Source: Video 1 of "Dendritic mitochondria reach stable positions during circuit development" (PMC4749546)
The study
The authors image mitochondria in the dendrites of retinal ganglion cells (RGCs), the output neurons of the eye, in flat-mounted mouse retina explants that leave the circuitry intact. They ask how development and neuronal activity relate to where dendritic mitochondria are and how they behave.

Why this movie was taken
It compares dendrites at three postnatal ages. Top panel: P9 (dendrites still growing, early synapse formation). Centre panel: P15 (mature dendrite branching, synapse formation under way). Bottom panel: P21 (mature dendrites and synapses). Each panel shows a stretch of RGC dendrite; no drug or light stimulus is mentioned for this movie. White signal is mtYFP, a yellow fluorescent protein targeted to mitochondria and delivered by gene gun; the rest of the dendrite is not separately labelled. Live confocal time-lapse at 0.9 frames per second, 120 frames; the printed clock runs from 00:00 to 02:11 (min:s). Scale bar 5 µm.

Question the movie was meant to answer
Do mitochondria in RGC dendrites move over about two minutes, and does this differ between the three ages?

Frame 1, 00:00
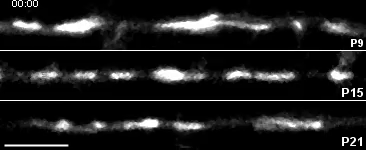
Retinal ganglion cells collect bipolar and amacrine input on their dendrites, and mitochondria stationed along those branches supply ATP and buffer calcium. In neurons generally, kinesin and dynein carry mitochondria along microtubules through Miro and TRAK adaptors, while anchoring holds others in place. Dendritic microtubules often have mixed polarity, so either motor could drive travel in either direction. Moving mitochondria commonly cover a few tenths of a micrometre to about a micrometre per second, so even a brief run should show within two minutes. The experiment asks whether such traffic occurs while the dendrite is still growing (P9) and whether it persists as branches and synapses mature (P15, P21).

At the start, all three dendrites are already stocked: mtYFP marks mitochondria strung in single file along each shaft, separated by dim gaps that a moving organelle could cross. The P9 stretch holds some long mitochondrial profiles, one about 5 µm with an oblique end that may be a branch or two overlapping organelles. The P15 mitochondria are mostly separate 1.5–3 µm segments, and the P21 stretch mixes small spots with a longer cluster. One stretch per age cannot establish a developmental trend in shape, and this single frame cannot tell parked mitochondria from moving ones.

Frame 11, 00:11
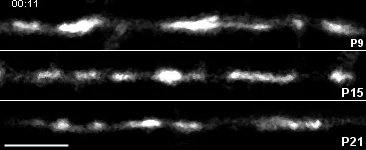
Most mitochondria stay parked, but motors are already carrying a few in the P9 and P15 dendrites. At P15 a small mtYFP segment leaves the label-side pair of mitochondria and crosses the gap beyond them at about 00:04–00:06. It slides along the next resident, and by 00:10 lies against the brightest mitochondrion, roughly 3 µm in 4–5 s (about 0.65 µm/s). The residents it passes keep their places, so tissue drift cannot explain it. At P9 another mitochondrion enters the stretch from beyond the label end at about 00:07. It travels about 2 µm at 0.5 µm/s and by 00:11 overlaps the mitochondrion nearest the label. The other P9 mitochondria, and all those at P21, hold position.

The contrast between a few travellers and many fixed neighbours suggests that residents are anchored while tracks beside them stay usable. In other neurons, actin tethering through VAP stabilises dendritic mitochondria (PMC10766606), which would keep ATP supply and calcium buffering local; this movie shows no tether. The P15 pair near the label now looks joined, but mtYFP cannot tell contact from fusion.

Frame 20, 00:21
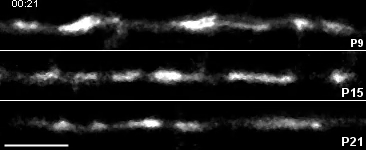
Mitochondria now travel in both directions along the P9 dendrite. The one that entered from the label end leaves the resident it was overlapping, crosses the gap and stops beside the small neighbouring spot by about 00:17. It covers about 2.3 µm at roughly 0.4 µm/s, and the resident stays behind. A second small mitochondrion runs the opposite way, toward the label end. It appears at the farthest mitochondrion at 00:14, passes it and the next resident, and reaches the side-branch point by 00:20, covering about 7 µm in 4–5 s (about 1.6 µm/s). That speed is typical of microtubule motors. Opposed traffic on one shaft would fit mixed-polarity microtubules or both kinesin and dynein at work, though neither is labelled. The long central mitochondrion retracts the end facing the branch by about 0.8 µm between 00:16 and 00:19.

At P15 the travelling segment emerges on the far side of the brightest mitochondrion at about 00:12. It moves another 1.3 µm and parks against the next resident by 00:16, so signal gathers there because a mitochondrion passed the brightest one. P21 mitochondria hold position, as do most residents at the other ages.

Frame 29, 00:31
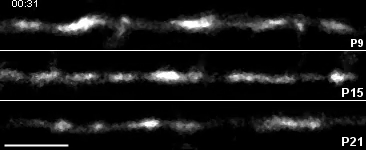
The mobile mitochondrion in the P9 dendrite sets off again in the same direction, away from the label end. From about 00:22 its leading edge advances 2–2.5 µm within a few seconds, a motor-like speed, and bridges to the next, dimmer mitochondrion. By 00:31 the gap behind it has reopened, leaving the neighbour brighter and the small spot reduced. Leaving the spot so readily favours a pause there over lasting fusion. The mitochondrion that reached the side branch now only creeps, about 1 µm in 10 s, probably because it is partly anchored there.

At P15 the parked segment reverses. At about 00:23 it leaves the resident and returns to the brightest mitochondrion at up to about 1 µm/s. The neighbour beyond then brightens by 00:26–00:28, so it has probably passed the brightest one again. Separately, a faint segment appears beyond the long label-side mitochondrion at 00:24 and persists. The nearby end spot keeps its brightness, so a mitochondrion emerging is more likely than a focus change. New signal also appears at the opposite end of this stretch at about 00:24, by arrival or refocusing. P21 mitochondria hold position.

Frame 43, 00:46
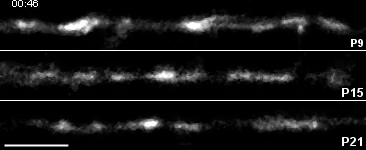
The mobile P9 mitochondrion now shuttles between two residents near the label. At about 00:34 it jumps back roughly 2 µm to the small spot within one or two frames. It lies across that spot until 00:35, and by 00:36–00:38 has returned to the neighbour. At 00:44–00:46 it separates again and moves back toward the spot. Repeated reversals at motor speed would fit opposing motors on one organelle or mixed-polarity microtubules, with pauses probably set by the residents or their surroundings. Near the side branch, the mitochondrion beside it extends its end toward the branch from about 00:33 and draws back by 00:44. The central long mitochondrion's brightest part shifts about 0.7 µm toward the branch, while its other end stays put.

At P15 the faint segment beyond the long mitochondrion creeps about 0.6 µm toward the end spot and remains there until about 00:44. Then the end spot, the faint segment and the oblique process all dim together. The spot leaves a diffuse halo and the opposite end also blurs, favouring local loss of focus over departure. P21 mitochondria remain in place.

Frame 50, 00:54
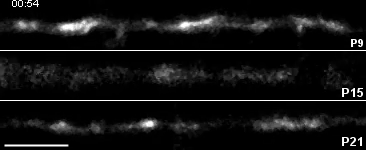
The small mitochondrion that reached the P9 side-branch point earlier now leaves it and runs along the shaft toward the long central mitochondrion. Until about 00:52 it only creeps, consistent with being tethered or paused at the branch. It then jumps about 1.4 µm between 00:53 and 00:54, roughly 1.3 µm/s, in the same direction as its inbound run. Its old position empties while the branch signal and neighbouring mitochondria stay put, so this is motor-driven transport rather than tissue drift. Branch points may be pausing places, but one branch cannot show that.

The long mitochondrion it approaches keeps redistributing: its brightest part shifts another 0.8 µm or so toward the branch. That shift began before the runner set off, so contact cannot have caused it; stretching or a second organelle sliding out from the overlap would fit. Nearer the label, the shuttling segment continues toward the label-side mitochondrion and nearly closes that gap.

At P15, mtYFP blurs and dims along the whole stretch, strengthening the focus-loss explanation, so motion or its absence cannot be judged there now. P21 mitochondria keep their positions, with only modest dimming of one.

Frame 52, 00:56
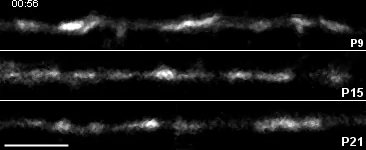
The running mitochondrion in the P9 dendrite reaches the long central one. It covers roughly another 1.2 µm by 00:55 at about the same speed. By 00:56 its former place on the shaft is nearly empty, and the long profile continues into a tapered extension toward the branch. Part of that extension probably belongs to the resident, whose brightest portion was already sliding this way, so runner and resident cannot be separated in this frame. The meeting could be docking, overlap on parallel tracks or fusion; mtYFP cannot tell them apart without evidence that matrix contents mix. The journey still links the side-branch point to a resident mitochondrion, showing how transport can redistribute organelles within an otherwise stable array. Near the label, the almost closed gap is clear again, so that approach has not produced a lasting join.

At P15, mitochondria along the whole stretch sharpen together by 00:56, and a compact spot returns within the label-end halo. This supports focus loss rather than departure into the oblique process. P21 mitochondria remain in place.

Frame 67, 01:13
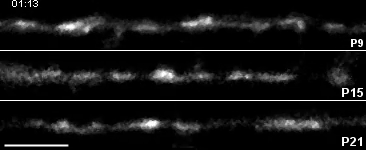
The P9 mitochondria that met now move apart in opposite directions, so the long one was probably passed rather than joined for good. A segment about 2 µm long slides out of its branch-side end and separates by 00:59. It moves about 2.5 µm toward the side branch between 00:56 and 01:05, about 0.3 µm/s, then parks. This continues the slow shift seen before contact, so the segment is probably part of the resident or an organelle overlapping it. Meanwhile a faint compact mitochondrion appears beyond the other end at about 00:59. It slides past the next resident and stands alone in the following gap at 01:06, about 4 µm in 7 s. Its direction and timing make it probably the runner, slowed from 1.3 to about 0.6 µm/s. Exchange of matrix contents remains possible.

Nearer the label, the shuttling segment reaches toward its neighbour at 00:57–00:59 and draws back by 01:00. The label-side mitochondrion then loses signal as a piece appears on the shaft beyond it, fitting partial departure.

P15 mitochondria show no net displacement. P21 mitochondria also stay put: some dim around 01:02–01:04 while others brighten, then both changes reverse, favouring a focus shift.

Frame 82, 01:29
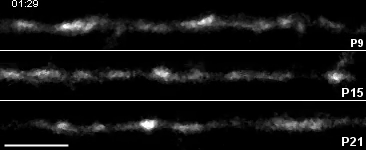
Mitochondria in the P9 dendrite now make short, local rearrangements rather than long runs. Near the label, the segment that had been reversing connects by 01:15 to the neighbouring mitochondrion through an oblique mtYFP bridge. Signal stays nearly continuous until about 01:26, and by 01:29 it is regrouped into a distinct spot beside the downturned end. A small mitochondrion shuttling between neighbours could produce this, as could stretching or transient contact; the shared label cannot show fusion. The segment parked near the side branch dims and spreads roughly 0.8 µm back toward the long mitochondrion it had left, without clearly rejoining. Its anchoring probably holds its position while one end is pulled, though defocus may contribute.

P15 mitochondria sharpen, blur together at 01:26, then sharpen again in the same places. The end spot's return confirms that it never departed. P21 mitochondria remain in place; the brightest looks more compact, but this small change is not transport.

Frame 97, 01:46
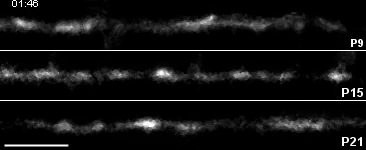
Mitochondria in the P9 dendrite make no new long run; they keep reshaping and shifting locally. The segment once parked near the side branch loses its distinct outline by about 01:37. By 01:46 faint mtYFP signal runs on into the near end of the long mitochondrion it had left, closing most of that gap. The segment has probably crept back or stretched, about 1 µm over 10–15 s, far slower than the earlier motor-like runs. This fits partial anchoring against intermittent pulling, but its dimming could also be defocus, and contact or overlap cannot be told from fusion. Near the label, the regrouped spot fades into the oblique bridge without a clear departure.

P15 mitochondria hold their places; the long one looks more segmented at 01:46, but only at the end, so this is not evidence of fission. P21 mitochondria also stay put, and the brightest has broadened again, so its earlier compact look was probably fluctuation.

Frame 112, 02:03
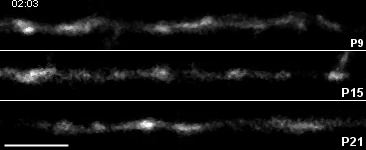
A bright mitochondrion in the P15 dendrite now travels. The organelle at the end of the stretch farthest from the label barely moves until about 01:52, then advances toward its neighbour. It meets that neighbour by 01:59 and overlaps it by 02:03, leaving its old position dim. It covers about 1.5 µm, mostly at 0.1–0.2 µm/s, slower than most P9 runs. The neighbour and the other P15 mitochondria keep their places, so tissue drift cannot explain this. Intermittent motor pulling against partial anchoring would fit the pace; mtYFP cannot show whether the two fused.

At P9 a compact mitochondrion enters from beyond the end farthest from the label at 02:00. It passes through the farthest resident's position and by 02:03 lies on its other side, having moved about 2.3 µm at roughly 1 µm/s. It follows the same direction as the early run toward the branch. The segment that crept back condenses into a distinct spot against the long mitochondrion. Near the label, the shuttling segment touches the label-side mitochondrion at about 01:51–01:54, then returns to its other neighbour by 01:56, another transient contact. P21 mitochondria stay put.

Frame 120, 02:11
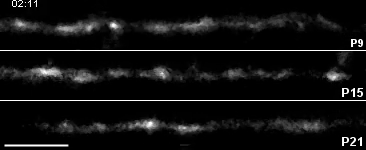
The newly arrived P9 mitochondrion runs about 6.5 µm in 8–9 s, and a P15 mitochondrion joins in. The compact P9 organelle crosses the gap, slides along one side of the next mitochondrion and reaches the side-branch point. It averages about 0.8 µm/s, pausing around 02:07–02:08 while alongside the resident, probably from crowding or a brief motor pause. It stays compact and leaves the resident in place, favouring passage beside it over lasting fusion. It ends where the early runner stopped at 00:20, so the branch point has received two mitochondria from the same direction.

At P15, the organelle that overlapped its neighbour probably slides past. Signal behind the neighbour fades, then a segment emerges beyond it and advances at about 1 µm/s by 02:11 to where a dim mitochondrion lay. Exchange of material remains possible.

P21 mitochondria still hold position. Over two minutes, traffic appears at P9 and P15 but not P21, consistent with stronger anchoring or less motor engagement at maturity. In developing mouse cortical dendrites too, motility falls over the first two postnatal weeks (PMC8423438). One stretch per age cannot prove a trend here.

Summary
Retinal ganglion cell dendrites keep most mitochondria parked along the shaft, probably by tethers, while microtubule motors move a few past them; neither is labelled here.

In the growing P9 dendrite, one mitochondrion enters from the label end at 00:07, pauses beside a small spot, moves to the next resident by 00:31, then shuttles between these places, with clear reversals at 00:34–00:38 and 00:44–00:46. Another runs the opposite way, about 7 µm at 1.6 µm/s, and stops at the side-branch point at 00:20. It leaves at 00:52, meets the long central mitochondrion, and probably passes it, continuing until 01:06. Meanwhile a segment slides out of that resident toward the branch (00:56–01:05), parks, and creeps back. A last one enters at 02:00 and runs about 9 µm to the branch by 02:11.

At P15, a small segment crosses a gap at 00:04–00:06, passes the brightest mitochondrion, parks at 00:16 and reverses at 00:23. Another segment emerges near the label at 00:24. Focus loss obscures the stretch, worst at 00:46–00:55. From 01:52 a bright mitochondrion moves onto its neighbour and probably passes it.

P21 mitochondria change brightness but keep their places.

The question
Yes, mitochondria move over two minutes, but only some, and only in the P9 and P15 stretches. P9 traffic runs almost throughout, in both directions, at about 0.3–1.6 µm/s. P15 traffic is sparser, clearest at 00:04–00:24 and 01:52–02:11, and also reverses. At P21 the same array is recognisable from 00:00 to 02:11, and no mitochondrion crosses a gap.

The first part is answered clearly, the age comparison only partly. It agrees with falling motility as dendrites mature, as seen in developing cortical dendrites (PMC8423438), and a wild-type P21 dendrite in the study's Video 4 shows no clear traveller either. But each age has one stretch, P15 has focus loss, and faint P21 movers could be missed. It does not show a cause.

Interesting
1. The P9 side-branch point receives two mitochondria from the same direction (00:20, 02:11) and holds the first for about 30 s before it continues the same way. Branch points may be pausing places. Confidence is moderate that it paused there, low that the branch is the reason. Test: label the dendrite and microtubule plus ends, then compare pause times at branch points and along unbranched shaft.

2. One P9 mitochondrion shuttles repeatedly over about 2–3 µm between residents near the label (00:34–00:46, 00:57–01:00, 01:49–01:56). It could be in a tug-of-war between motors, or making brief fusions. I am fairly sure of the early reversals, less sure it is one organelle throughout. Test: photoactivate matrix GFP in the shuttling mitochondrion and watch for transfer, with and without mitofusin loss or dynein inhibition.

3. Travelling mitochondria pass residents without displacing them, at P9 (00:14–00:19, about 02:08) and P15 (00:06–00:12). Anchoring may act on individual organelles while nearby tracks stay open. Confidence is fairly high for P9, moderate for P15. Test: use super-resolution imaging with photoconverted single mitochondria and labelled microtubules, and perturb candidate anchors such as VAP.

